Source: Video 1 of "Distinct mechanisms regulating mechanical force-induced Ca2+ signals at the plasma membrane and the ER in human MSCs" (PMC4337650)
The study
The authows pull on beads attached to the surface of cultured human mesenchymal stem cells (HMSCs) with optical laser tweezers, and use FRET biosensors to ask whether and how external force affects Ca2+ signals at different places in the cell.

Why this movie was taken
It is part of the basic force experiment. One HMSC expresses a cytosolic FRET Ca2+ biosensor (ECFP/YPet) and is filmed before and after a 10 µm fibronectin-coated bead on it is pulled with about 300 pN. The text cites it with experiments in medium without extracellular Ca2+. Colour shows the YPet/ECFP emission ratio: cold colours mean low Ca2+, hot colours high Ca2+. Single panel; the bead is not marked, and no force-onset mark or clock is seen in the frames supplied. The caption gives a duration of 2700 s for 189 frames (about 14 s per frame if evenly spaced; the methods say 10 s intervals, so exact timing is unsure). No scale bar.

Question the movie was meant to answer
Does cytosolic Ca2+ change over time in this cell before and after force is applied, and if so, when, where and in what pattern?

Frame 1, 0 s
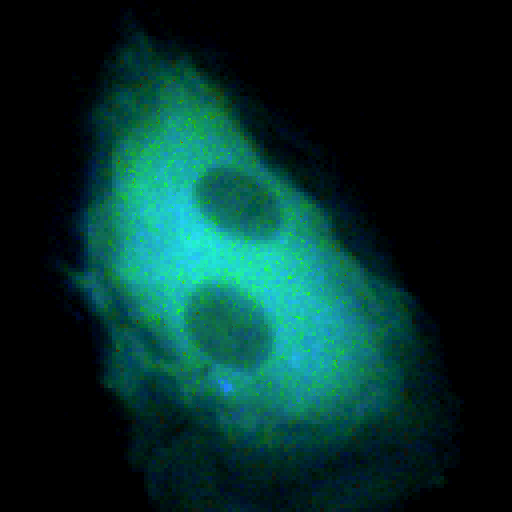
This human mesenchymal stem cell is at or near resting Ca2+: the biosensor's FRET ratio is low to intermediate throughout the cytoplasm, with no wave or local hot spot. In cells generally, pumps in the plasma membrane and ER hold cytosolic Ca2+ near 100 nM, against millimolar levels outside and a large store in the ER. Ca2+ can rise through plasma-membrane channels or by release from the ER, typically through IP3 receptors. When Ca2+ binds the sensor, ECFP and YPet change their relative positions and energy transfer rises.

The sensor fills the thick cell body and fades into the thin, spread margins, so brightness there mainly follows sensor amount and cell depth, while the ratio reports Ca2+. Two smooth ovals contain little sensor and are probably nuclei of one binucleate cell, although two closely apposed cells, or a bead shadow over one oval, cannot be excluded. Scattered single-pixel ratio differences look like noise rather than Ca2+ puffs.

The pull will load fibronectin-binding integrins and, through them, the actin cytoskeleton. If extracellular Ca2+ is absent here, as the citation suggests, any sustained rise would have to come mainly from internal stores. One frame cannot show whether this cell already oscillates spontaneously.

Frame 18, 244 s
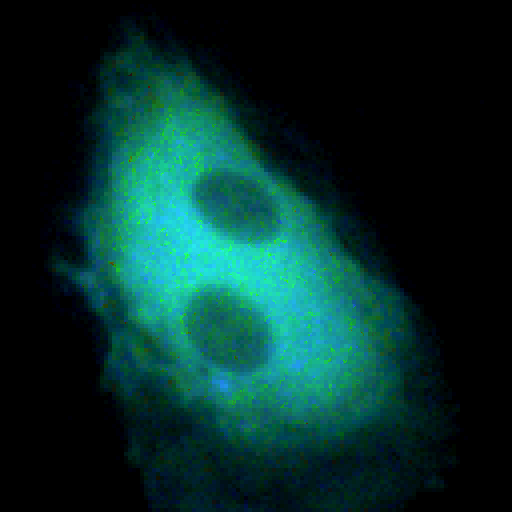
The cell holds its cytosolic Ca2+ at rest for these four minutes: the biosensor ratio stays low to intermediate through the cell body and thin margins, with no wave, global spike or growing hot spot. Leak into the cytosol is therefore probably balanced by pumping into the ER and out across the plasma membrane. Human mesenchymal stem cells often oscillate spontaneously in other work, but this one shows no such activity here, although a transient of only a few seconds could fall between samples. Force onset is unmarked, so this looks like a baseline but cannot be confirmed as one.

The small low-ratio spot beside one nucleus persists in place, so it is not a Ca2+ event. It may be sensor in an acidic lysosome, where YPet is quenched more than ECFP, or autofluorescence. The cell stays spread and anchored, with only slight movement of a thin side process, probably ordinary actin remodelling.

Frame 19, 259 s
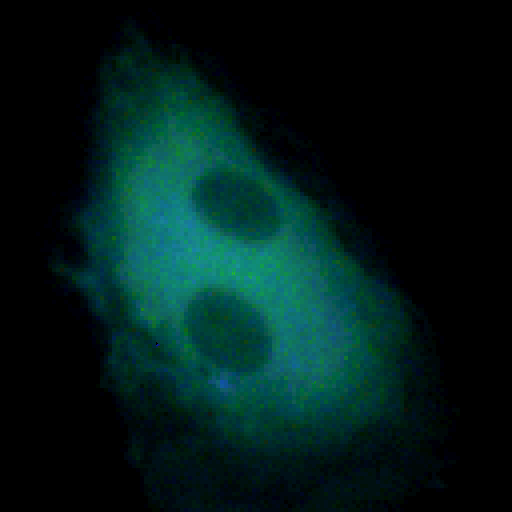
The cell still holds cytosolic Ca2+ at rest. The sensor's ratio stays low to intermediate through the cell body, with no wave front, hot spot or edge-to-centre gradient, so neither the ER nor the plasma membrane is visibly adding Ca2+ faster than pumps remove it.

The abrupt, cell-wide loss of brightness is probably an imaging change, such as in illumination, exposure or display scaling, because Ca2+ binding should shift the ratio. Bleaching or sensor turnover would be gradual, and a leak through torn membrane should bring Ca2+ in if any is present outside. Slight ratio differences over the nuclei are within the noise of these sensor-poor regions.

The step could mark a break between the recordings before and after the pull, but that is a guess. If force has begun, the cell has not yet answered with a Ca2+ rise. Its outline, side process and nuclei are almost unmoved, so no large contraction or detachment has occurred.

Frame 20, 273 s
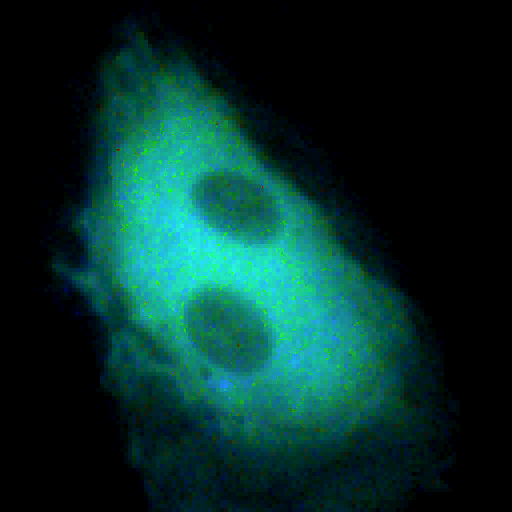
The cell is still at resting Ca2+. With brightness restored throughout, the biosensor ratio remains low to intermediate, and no front spreads from an edge, the nuclei or any spot where a bead might sit. The isolated higher-ratio pixels are scattered over cytoplasm, nuclei and dim margins alike. That fits noise better than clustered IP3-receptor puffs, which should brighten neighbouring pixels together.

The recovery within one sampling interval shows that the cell did not lose its sensor at 259 s: bleaching or leakage through torn membrane would not reverse in about 14 s, and new synthesis is far too slow. The earlier dimming is therefore best read as a brief imaging dip rather than a lasting change of settings, and it is weak evidence for when the pull began.

The outline, side process and both nuclei hold their positions, so the cell shows no large contraction or loss of adhesion. If force is already on, neither store release nor Ca2+ entry has visibly raised bulk cytosolic Ca2+.

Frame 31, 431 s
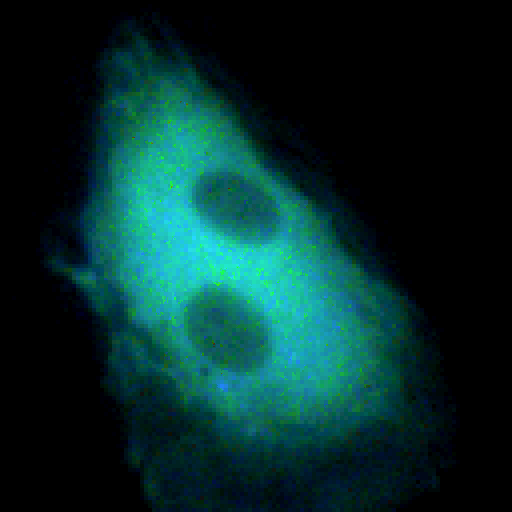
The cell keeps its cytosolic Ca2+ at rest for these further two and a half minutes. The biosensor ratio stays low to intermediate from the perinuclear cytoplasm to the margins, and its small variations come and go without building, spreading or recurring at one site. Release from the ER and leak across the plasma membrane are therefore probably still matched by pumping. With more than seven minutes now quiet, frequent, large spontaneous oscillations look unlikely in this cell, although slow ones or transients of a few seconds remain possible.

The whole cell dims mildly again near 345 s and recovers without a ratio shift, which supports fluctuating illumination or focus and further weakens my earlier guess that the 259 s dip marked a break at the pull.

The thin side process shifts slightly, probably through ordinary actin turnover, while the nuclei and main outline hold. If force is already on, it has caused neither visible contraction nor a bulk Ca2+ rise.

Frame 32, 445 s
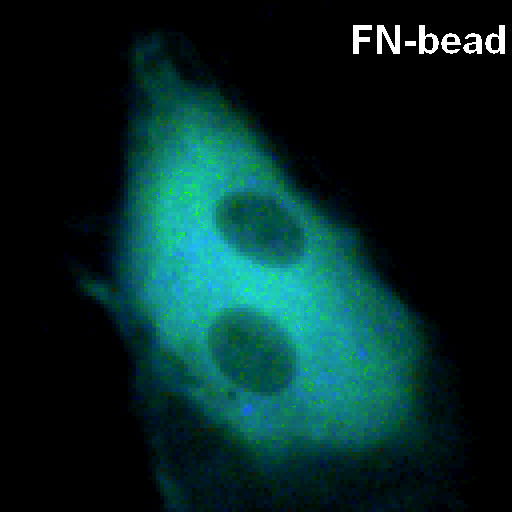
The cell still holds resting cytosolic Ca2+ as the "FN-bead" label appears, so the earlier seven minutes were probably its baseline, and my suggestion that the pull might fall at 259 s now looks wrong. The label probably opens the fibronectin-bead part of the experiment, but it does not show whether the tweezers are already pulling. The biosensor ratio stays low to intermediate, with no focus or front that could mark store release or Ca2+ entry near a bead.

Both nuclei, the low-ratio spot and the side process move together by nearly the same distance. The cell was therefore repositioned in the field, probably between two recordings, rather than crawling or being dragged; a local pull should deform it unevenly. Real time may also be missing here, so any delay to a response cannot be timed from this frame alone. The thin margins look fainter, but a changed focus or background could explain that as well as slight retraction.

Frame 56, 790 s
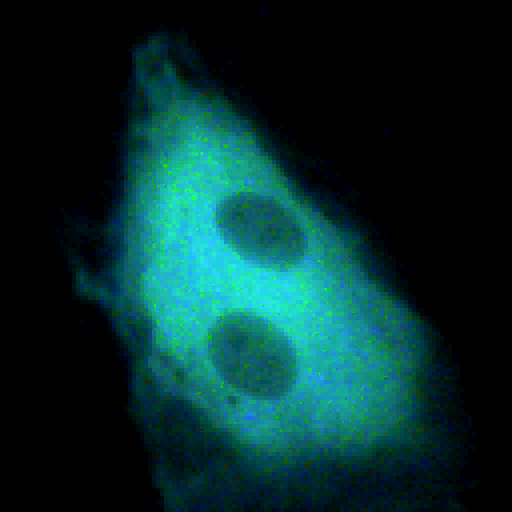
The cell keeps cytosolic Ca2+ at rest for nearly six minutes after the "FN-bead" label appears. The biosensor ratio stays low to intermediate around both nuclei and out to the margins, with no wave, spike or persistent new hot spot in any of the samples, which come about every 14 s. Only a transient shorter than that could have been missed.

The label is gone by 560 s, so it may mark bead attachment rather than the pull. If so, fibronectin binding to integrins, without sustained load, has not raised bulk Ca2+ here so far. If the tweezers are already pulling, the response is slow or absent.

The body brightens modestly without a ratio shift, which suggests focus or illumination rather than Ca2+ binding. The thin margins are visible again, so the slight retraction I considered at 445 s is unlikely. The side process becomes blunter and a faint veil shows beside it, probably local actin remodelling, while the nuclei and main outline barely move, giving no sign of strong contraction.

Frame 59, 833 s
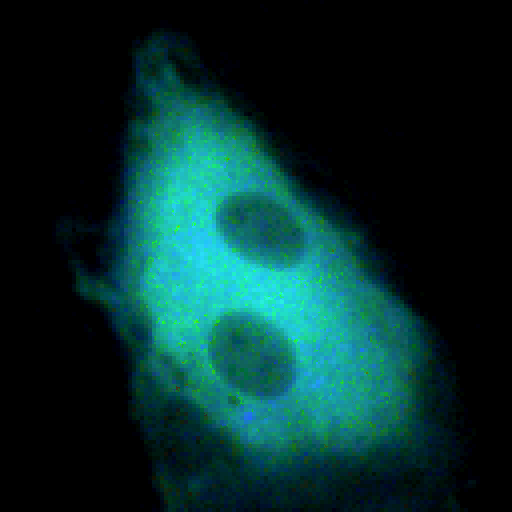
The cell still holds its cytosolic Ca2+ at rest. The biosensor ratio stays low to intermediate from the perinuclear cytoplasm to the margins in every consecutive sample, about 14 s apart, as it has since the movie began. A missed spike is unlikely if this cell's transients last as long as those of adipose mesenchymal stem cells, about two minutes on average (PMC5397732). The scattered higher-ratio pixels change position from sample to sample without clustering or spreading, so they look like noise rather than local store release.

The low-ratio spot near one nucleus stays in place, as does a small sensor-poor body beside it, probably a vacuole or lipid droplet that excludes the cytosolic sensor. The nuclei and main outline also hold, and the faint extension by the side process becomes only marginally clearer, within ordinary actin remodelling. The cell therefore shows neither contraction nor a Ca2+ response, and these frames still do not reveal whether the pull has begun.

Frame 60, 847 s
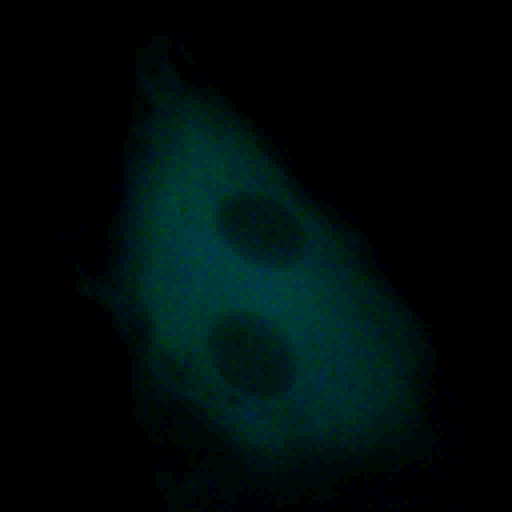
The cell still shows resting cytosolic Ca2+: although the sensor signal falls sharply everywhere within one sample, the ratio stays low to intermediate in the cytoplasm around both nuclei and toward the margins. A Ca2+ rise should increase YPet emission at the expense of ECFP and shift the ratio, usually from a starting site. Here the body, nuclei and side process all dim together, with no front or focus.

The loss resembles the dip at 259 s, which reversed by the next sample, so an illumination or exposure lapse is again the likeliest cause. Sensor escaping through torn membrane is less likely, since the outline and both nuclei stay in place, but only the next samples can show whether the signal returns. The weak signal could hide a small or local Ca2+ change, especially at the thin margins, though a large global spike should still show. The cell neither contracts nor visibly deforms, so nothing here marks the start of the pull.

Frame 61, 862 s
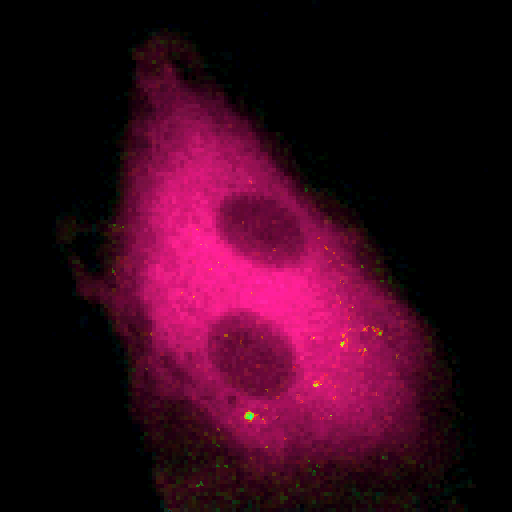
The cell's cytosolic Ca2+ appears to surge for the first time: within one sample the biosensor ratio jumps from resting level to the top of the scale through the body, over both nuclei and into the side process. Waves of store release in other cells travel tens of micrometres per second, so one could cross this cell between samples, and the saturated scale hides its origin. If the medium lacks Ca2+, the ER, probably through IP3 receptors, is the likeliest source.

The persistent low-ratio spot, and several newly revealed small ones, do not follow the cytosol, which fits acidic vesicles or autofluorescence rather than cytosolic sensor.

Because this jump directly follows the 847 s dimming, a lapse in ECFP detection could mimic it; a graded decay or repeat spikes would favour real Ca2+. The outline and nuclei barely move, so no contraction accompanies the rise yet.

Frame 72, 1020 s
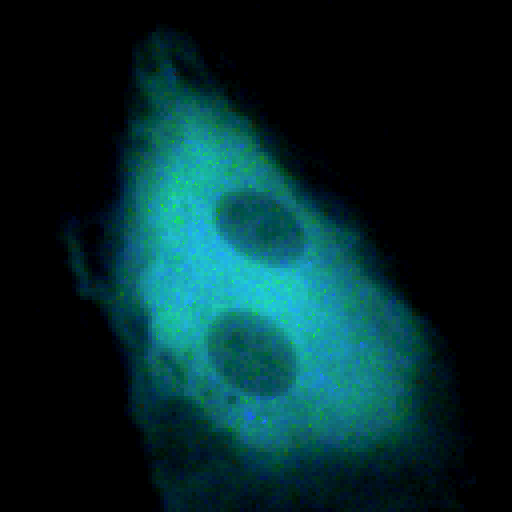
The cell fires a second Ca2+ rise about a minute after the first and clears both. By 876 s the 862 s rise has fallen almost to rest, with a slight excess left only at the pointed end, and by 890 s the whole cell is at rest. That uneven last trace favours a real transient over a lapse in ECFP detection, though the dimming just before it keeps some doubt.

At 919 s the biosensor ratio rises moderately around the lower nucleus and the adjacent thin margin, while the upper half is still at rest. By 933 s the rise has reached the whole cell: it is near saturation at the pointed end and intermediate around both nuclei and in the lower half. By 948 s it is gone. The cell has therefore probably launched a release wave from near the lower nucleus that ran to the pointed end, as when Ca2+ freed by one group of IP3 receptors sensitises the next. The pointed end is strongest in the later sample, so strength there need not mean that release begins there.

Recovery within about 15 s implies fast clearance, probably by SERCA and plasma-membrane pumps. The cell then stays at rest through 1020 s. The side process thins slightly, while the nuclei and main outline hold, so no strong contraction follows.

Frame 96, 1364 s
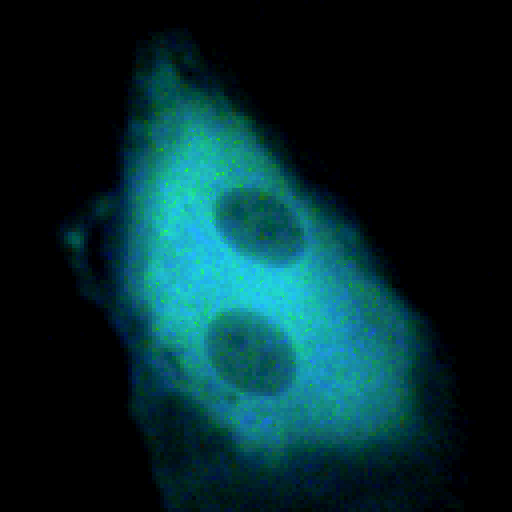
The cell remains at resting Ca2+ for nearly six more minutes: in every sample, about 14 s apart, the biosensor ratio stays low to intermediate in the cytoplasm, over both nuclei and toward the margins. No rise repeats those at 862 and 919-933 s, so that pair did not open a visible train of oscillations. The cell perhaps fired twice spontaneously and then fell silent, with the ER able to refill and IP3 receptors able to recover. If the pull is on, it is driving neither a sustained rise nor slow oscillations in bulk cytosol.

The clearest change is at the side process, which thickens at its tip from about 1190 s as a thin arm linking it back to the cell body becomes clearer. Cytoplasm is probably flowing into a small actin-driven protrusion, at a ratio close to that of the cell body, so this remodelling needs no visible Ca2+ rise. The nuclei and main outline hold, without visible contraction.

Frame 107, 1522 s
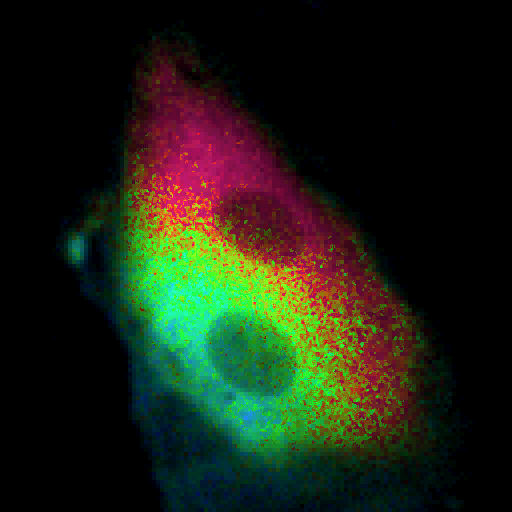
The cell now appears to have launched another Ca2+ wave, caught partway across. It rested through 1508 s, yet by 1522 s the biosensor ratio is saturated from the pointed end over the upper nucleus, high along the adjoining long edge down to the flank away from the side process, intermediate between the nuclei, and near rest at the lower flank on the process side and at the process tip.

One snapshot cannot show where it began. Release could have started at the pointed end, or along the long edge, with the pointed end filling later, as it did between 919 and 933 s.

A graded front spanning much of the cell suggests regenerative release, with Ca2+ freed by one group of IP3 receptors sensitising the next. If the medium lacks Ca2+, the ER is the likely source. The upper nucleus is nearly as high as its surroundings, as expected if Ca2+ enters through nuclear pores, though overlying cytoplasm could contribute.

No dimming precedes this rise, and it comes ten minutes after the last one, so the cell's spontaneous activity, if that is what this is, is sparse. The outline and nuclei hold, so no contraction is visible yet, and a link to the pull is unproven.

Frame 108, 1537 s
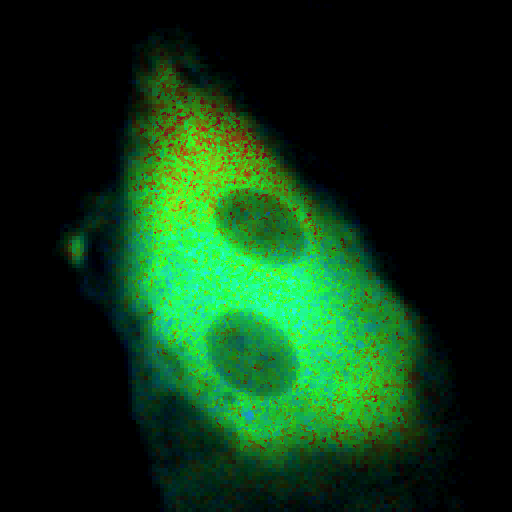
The cell is clearing Ca2+ from the places where the rise was strongest: within one sample the biosensor ratio falls from saturation to intermediate, still patchily high, at the pointed end, and from high to intermediate along the long edge. Over the same interval the lower flank on the process side and the side process tip rise from near rest to intermediate, and the cytoplasm between the nuclei changes little. The whole cell is now moderately elevated, with much of the gradient gone.

This opposite change fits a wave that crossed toward the process side and weakened, as SERCA and plasma-membrane pumps removed Ca2+ behind it and IP3 receptors closed. Ca2+ diffusing from the high side into the low side could also add to the levelling.

No saturated front appears on the process side of the lower half, so the wave either faded there or peaked between samples. The upper nucleus falls with its surroundings, as expected if Ca2+ equilibrates through nuclear pores. The opposite changes on the two sides argue against a detection fault that affects the whole cell at once. The outline and nuclei hold, without visible contraction.

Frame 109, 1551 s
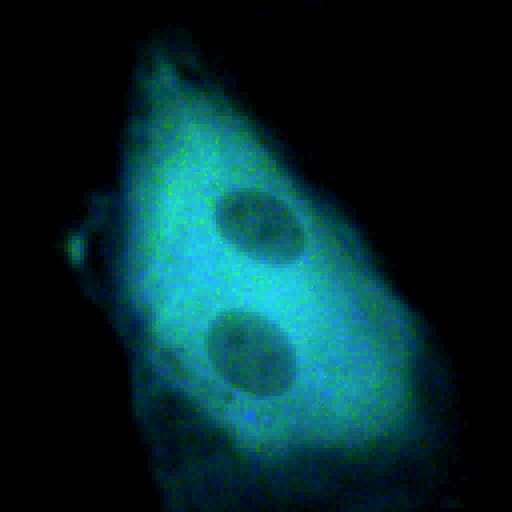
The cell has finished clearing this rise and is back at resting Ca2+. The biosensor ratio is now low to intermediate from the pointed end to both flanks, and the end-to-end gradient is gone. The moderate rise on the process side of the lower half has also vanished without becoming a saturated front, so the wave probably weakened before crossing the whole cell at full strength.

If this was store release, IP3 receptors have probably closed while SERCA refills the ER and plasma-membrane pumps export the rest. Both nuclei fall with the cytoplasm, as expected if Ca2+ equilibrates through nuclear pores.

The cell needed two samples, about 28 s, to go from saturation to rest, and it passed through a graded, uneven intermediate state. That supports a real transient and makes a temporary ECFP detection fault less likely. The outline and nuclei hold, so no contraction follows.

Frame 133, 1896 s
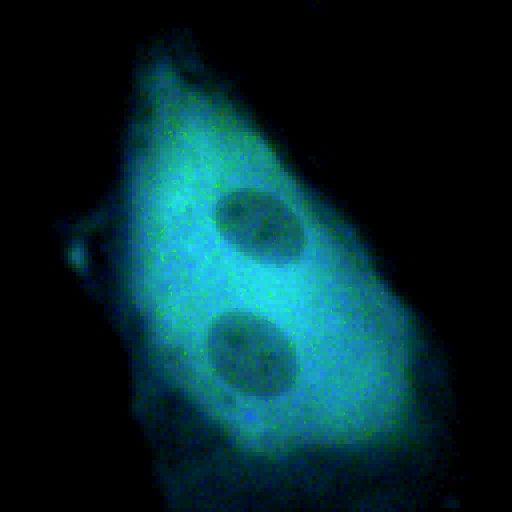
The cell stays at resting Ca2+ for nearly six more minutes after the 1522 s rise. In every sample, about 14 s apart, the biosensor ratio is low to intermediate from the pointed end to both flanks, and both nuclei match the cytoplasm. The rise therefore left no plateau and no sign of lasting Ca2+ entry, and it began no visible train of oscillations.

The cell's rises so far, at 862, 919-933 and 1522 s, are sparse and irregular: two about a minute apart, then one about ten minutes later. They could be spontaneous, since most human mesenchymal stem cells on glass oscillate without stimulation (PMC4203723). All three also follow the "FN-bead" label, so integrin binding to the bead could have favoured them, but nothing here tests that.

The side process remodels slowly: its rounded tip shrinks and dims while the arm joining it to the body straightens into a thin strand, probably through local actin turnover. The nuclei and main outline hold, so neither a delayed contraction nor an obvious pull-driven deformation appears.

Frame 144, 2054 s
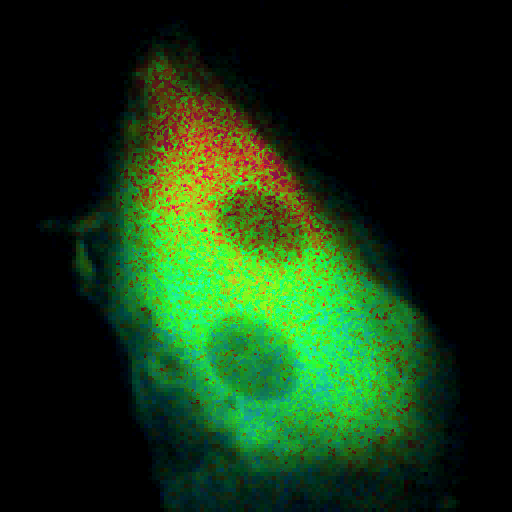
The cell raises cytosolic Ca2+ again, now after a "Force" label that appears at 1924 s and probably marks the start of the 300 pN pull. It is at rest through 2025 s. By 2039 s the biosensor ratio is at the top of the scale throughout, including both nuclei and the side process, and by 2054 s it is already falling: still high at the pointed end, mixed over the upper nucleus and intermediate around the lower nucleus. The pointed end is therefore the last place to clear, and where the rise began is hidden between samples.

The rise follows the label by about 115 s if the times are continuous. Such a delay would argue against force simply opening a channel and flooding the cytosol at once. However, the side process gains a new spike and the thin margins look fuller abruptly as the label appears, so some recording time may be missing and the delay is uncertain.

If the medium lacks Ca2+, the ER is the likely source, perhaps through IP3 receptors engaged via integrins and actin. The three earlier rises preceded the label, so one more cannot prove that force caused this one. The nuclei and main outline hold, without obvious contraction.

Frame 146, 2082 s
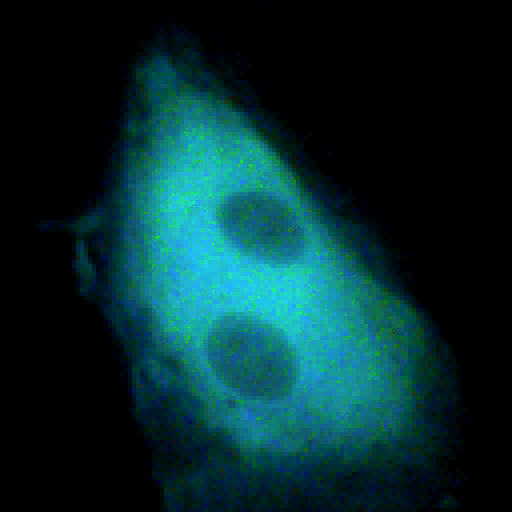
The cell clears Ca2+ from the pointed end while the lower flank, on the side away from the thin process, stays up and climbs. By 2068 s the biosensor ratio is near rest around the pointed end, but that flank is intermediate to high and patchily saturated at its edge, higher than it was at 2054 s. By 2082 s the flank is also at rest, with only a faint residue at its margin.

Because the flank rises again while everywhere else falls, the cell has probably started a second, local release there about 29 s after the first rise. A single wave passing late from the pointed end to the flank is less likely, since the whole cell was already saturated at 2039 s. IP3 receptors in the flank may have recovered sooner, while most of the cell was still refractory or its ER partly emptied, so that this release did not spread. SERCA and plasma-membrane pumps probably then cleared it.

This reversal of the gradient argues strongly against a fault fixed at one end. If the pull continues, it has not sustained the rise. The nuclei and outline hold, without visible contraction.

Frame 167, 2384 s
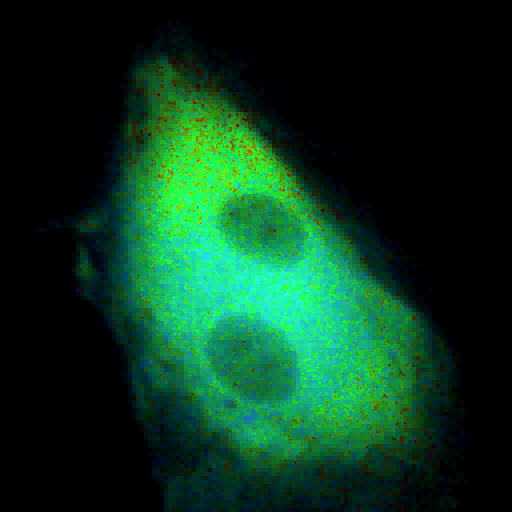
The cell now oscillates: it raises Ca2+ six times in under five minutes, each time falling back to rest or nearly so. After a faint spot at the flank away from the side process at 2097 s, the biosensor ratio is near saturation through most of the cell at 2111 s. It rises again at 2169-2183 s, weakly at 2212 s, broadly at 2255 s, locally at 2298 s, and from 2355 s onward.

Most of these rises begin at the same flank. At 2169 s the flank is saturated while the pointed end is at rest; by 2183 s the flank has nearly recovered and the pointed end is high. At 2355 s only the flank edge is raised, and by 2370 s the whole cell is high, with the pointed end saturated. The cell therefore sends regenerative release waves from a recurrent flank site toward the pointed end, which peaks and clears last. The rises at 2212 and 2298 s stay near the flank, like abortive waves in models of IP3-receptor release (PMC4300085), probably because receptors or ER stores had not fully recovered.

Only three rises came in the roughly half hour before the "Force" label, so the pull probably promotes oscillations, although one cell cannot prove it. Return to rest fits ER release, IP3-receptor closure and SERCA refilling better than a steadily open channel. At 2384 s the latest rise is partly cleared. The nuclei and outline hold, without visible contraction.

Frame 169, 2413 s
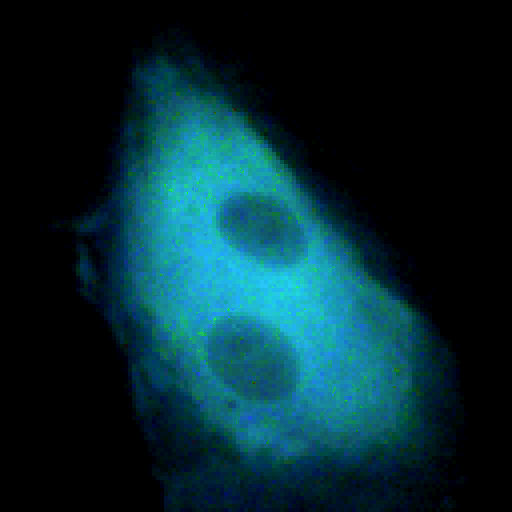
The cell completes the clearance of its latest Ca2+ rise. The biosensor ratio, already down from its 2370 s peak to intermediate at 2384 s, is low to intermediate from the pointed end to both flanks by 2398 s and stays there at 2413 s. The fall from peak to rest thus takes about 28 s. With no raised plateau, release has probably stopped, through IP3-receptor closure or partial ER depletion, while SERCA and plasma-membrane pumps remove the Ca2+. Lasting entry through a force-opened channel would be expected to hold the ratio up, so these frames favour a pulse, even if the pull continues.

No local release restarts at the flank as the pointed end recovers, unlike at 2068 s. The regions fall together over the last step, so no wave direction can be read from these two samples. Both nuclei also recover by 2398 s, which leaves time for Ca2+ to equilibrate through nuclear pores. The outline and nuclei hold, without visible contraction.

